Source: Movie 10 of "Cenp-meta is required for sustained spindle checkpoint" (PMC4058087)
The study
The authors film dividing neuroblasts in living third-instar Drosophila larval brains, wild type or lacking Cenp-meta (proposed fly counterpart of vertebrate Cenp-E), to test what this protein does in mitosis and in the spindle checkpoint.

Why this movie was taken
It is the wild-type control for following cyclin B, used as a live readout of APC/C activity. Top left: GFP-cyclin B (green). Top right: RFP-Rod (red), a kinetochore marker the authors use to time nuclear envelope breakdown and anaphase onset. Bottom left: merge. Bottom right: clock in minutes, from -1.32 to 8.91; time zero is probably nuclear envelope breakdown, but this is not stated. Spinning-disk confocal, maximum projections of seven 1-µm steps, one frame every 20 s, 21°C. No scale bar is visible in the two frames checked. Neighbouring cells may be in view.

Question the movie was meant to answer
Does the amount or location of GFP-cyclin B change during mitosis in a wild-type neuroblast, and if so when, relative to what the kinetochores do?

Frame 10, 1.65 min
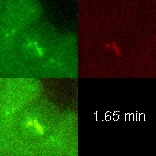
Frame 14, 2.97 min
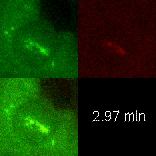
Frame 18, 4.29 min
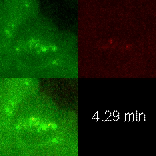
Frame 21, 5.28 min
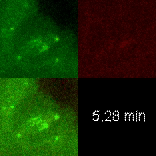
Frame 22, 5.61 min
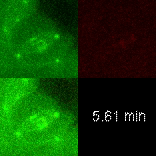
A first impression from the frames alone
The spindle turns in one direction by about 100 degrees, from parallel to perpendicular to the tissue edge, then nearly stops as cyclin B falls. Seen: the Rod/cyclin B band at 1.65-1.98 min lies roughly parallel to the tissue edge. It tilts by 2.97-3.30 min, its ends become the cyclin B poles, and the pole axis keeps turning the same way until about 6.6-6.9 min. At that point one pole faces the tissue edge and the other lies deep. If the early band marks the spindle axis, the total turn by eye is about 100 degrees, twice what the summary counted from visible poles alone. Neighbouring foci do not circle with it. The axis then changes little through 7.59 min. Established: larval neuroblast spindles usually form close to the polarity axis and need only modest correction. Inference: cortical dynein (Pins/Mud) may have corrected an initially misplaced spindle, arriving just before anaphase. The end of turning and the start of cyclin B loss may be linked or coincidental. Alternatives are whole-cell rotation or 3D tilt seen in projection.

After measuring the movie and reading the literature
A fly stem cell's spindle turns before dividing
In one normal fly brain stem cell, the two ends of the division machinery swung by about 60 degrees in the image (about 95 if an earlier band marks the same axis), and cyclin B had already begun to fall well before the turn ended.

Limits first: this is 1 of 1 wild-type cell with these markers, seen only as a projection, with no polarity or motor marker. The 3D angle, the cause and how common the turn is cannot be tested here.

The turn itself is seen. Both spindle poles carry cyclin B and can be followed from 3.96 min. Their axis swings steadily by 61° until 6.93 min, about 22° per minute. Rod, which streams along the spindle, follows the same axis and joins smoothly to the early kinetochore band, giving 90-98° in all. Relative to the dark edge the axis goes from roughly parallel to perpendicular. The first third depends on that band lying along the spindle, which Rod continuity supports but does not prove. Before 2 min the band moved the opposite way.

Pole separation grows and the poles appear late, so tilt into the plane is probably part of it. Tilt alone is not enough: if both poles stay in the 6 µm stack, the tracked part needs at least 47° of real turning.

The timing claim fails. Cyclin B begins to fall at about 5.45 min on my fit, about 4 min in the paper's curve. The turn slows at about 6.55 min, and the axis differs by another 8-12° in anaphase. One cell gives no evidence of a causal link.

The central cyclin B clusters turn only about 20° while the poles turn about 60°. This argues against in-plane rotation of the whole cell. It does not show that poles move around still chromosomes: a rigid 3D tumble with free depth fits 8 of 11 frames within 4°, though it misses three by 9-16°, and the widest mask lets the central axis drift too.

Other movies: 0 of 5 repeat the large turn, and only one is a fair test. That mutant cell turns slowly by 37°, mostly early, then drifts back. The other wild-type movies start late or show no reliable poles.

I found no mention in the source paper; Fig. 4A shows stills with differing axes, without comment. The nearest opened paper, PMC4113110, describes centrosomes pre-placed at opposite sides before mitosis; a large turn in a larval neuroblast would be atypical, but key papers on metaphase orientation could not be opened.

Verdict: the turn is real in this cell, the timing clause is not supported, and the dynein/Pins/Mud mechanism is untested. Original z-stacks of the authors' 11 wild-type cells would settle it.

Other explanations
1. Whole-cell or tissue rotation purely in the image plane (about 7%). For: round cell with no cortical mark. Against: central clusters turn about 20° where poles turn 60°, the edge is steady, and a neighbouring pair has the same axis in frames 17 and 26.

2. Rigid 3D tumble of the spindle or whole cell (about 35%; a spindle tumble is one form of the best explanation). For: a rigid model with free depth fits the poles and clusters within 4° in 8 of 11 frames. Against: misfits of 16, 13 and 9° in frames 17, 24 and 27, with cluster positions uncertain by a pixel or more. It is a flexible model, so the fit is weak support. Not excluded.

3. The early band is the chromosome array, not the spindle, so only about 60° is real (about 25%). For: the central cluster line keeps a similar slope from the early band to metaphase. Against: Rod rotates without a break into the pole axis, and the right end of the band in frames 15-16 lies where the right pole is in frame 17.

4. Wrong foci linked as poles (less than 5%). Against: smooth paths; Rod anaphase masses lie near the same axis.

5. The turn ends because cyclin B falls (less than 10%). Against: onset precedes the stop by 1.1-2.5 min. A delayed effect is not excluded.

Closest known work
Nearest opened: PMC4113110 (passages plus 12,000 characters), review. In larval and later embryonic neuroblasts one centrosome stays apical and the other settles basally before mitosis, except in the first embryonic cycle. Its references include Kaltschmidt 2000 (spindle rotation in embryonic neuroblasts) and Rebollo 2009 (alignment without rotation after the first cycle); titles seen, papers not opened. Same: cell type and question. What is left as new: one wild-type larval neuroblast with a 60-95° projected turn, and its timing against cyclin B loss.

PMC6138640 (passages): larval division axes across cycles; whole-neuroblast rotation not excluded. Differs: compares successive axes, not turning within a mitosis.

PMC3254608 (passages): Insc/Pins/Mud; cites Siller & Doe 2008 on metaphase spindle orientation in neuroblasts, not opened. That unopened work may already show such turning.

PMC4958339 (abstract opening only): wing disc spindle angles vary widely in prometaphase and metaphase. Different tissue.

PMC5839792 (abstract opening only): epithelial spindle dynamics linked to Wee1/Cdk1. Different system.

PMC3072095 could not be opened.

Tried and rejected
Green-band axis without masking poles: contaminated by neighbour foci after frame 20; replaced by circular masks and pole tracking. My first reading that the plate stands still was narrowed: it drifts about 20° and a rigid 3D tumble is not excluded. My first reading of Movie 11 as having no sustained turn was corrected to a slow 37° turn. The cyclin B fit uses display-scaled 8-bit data and one neighbour region, so it is approximate. Back-tracking poles before frame 17 was not trusted. Movie 4 and Movie 1 axes were unstable.

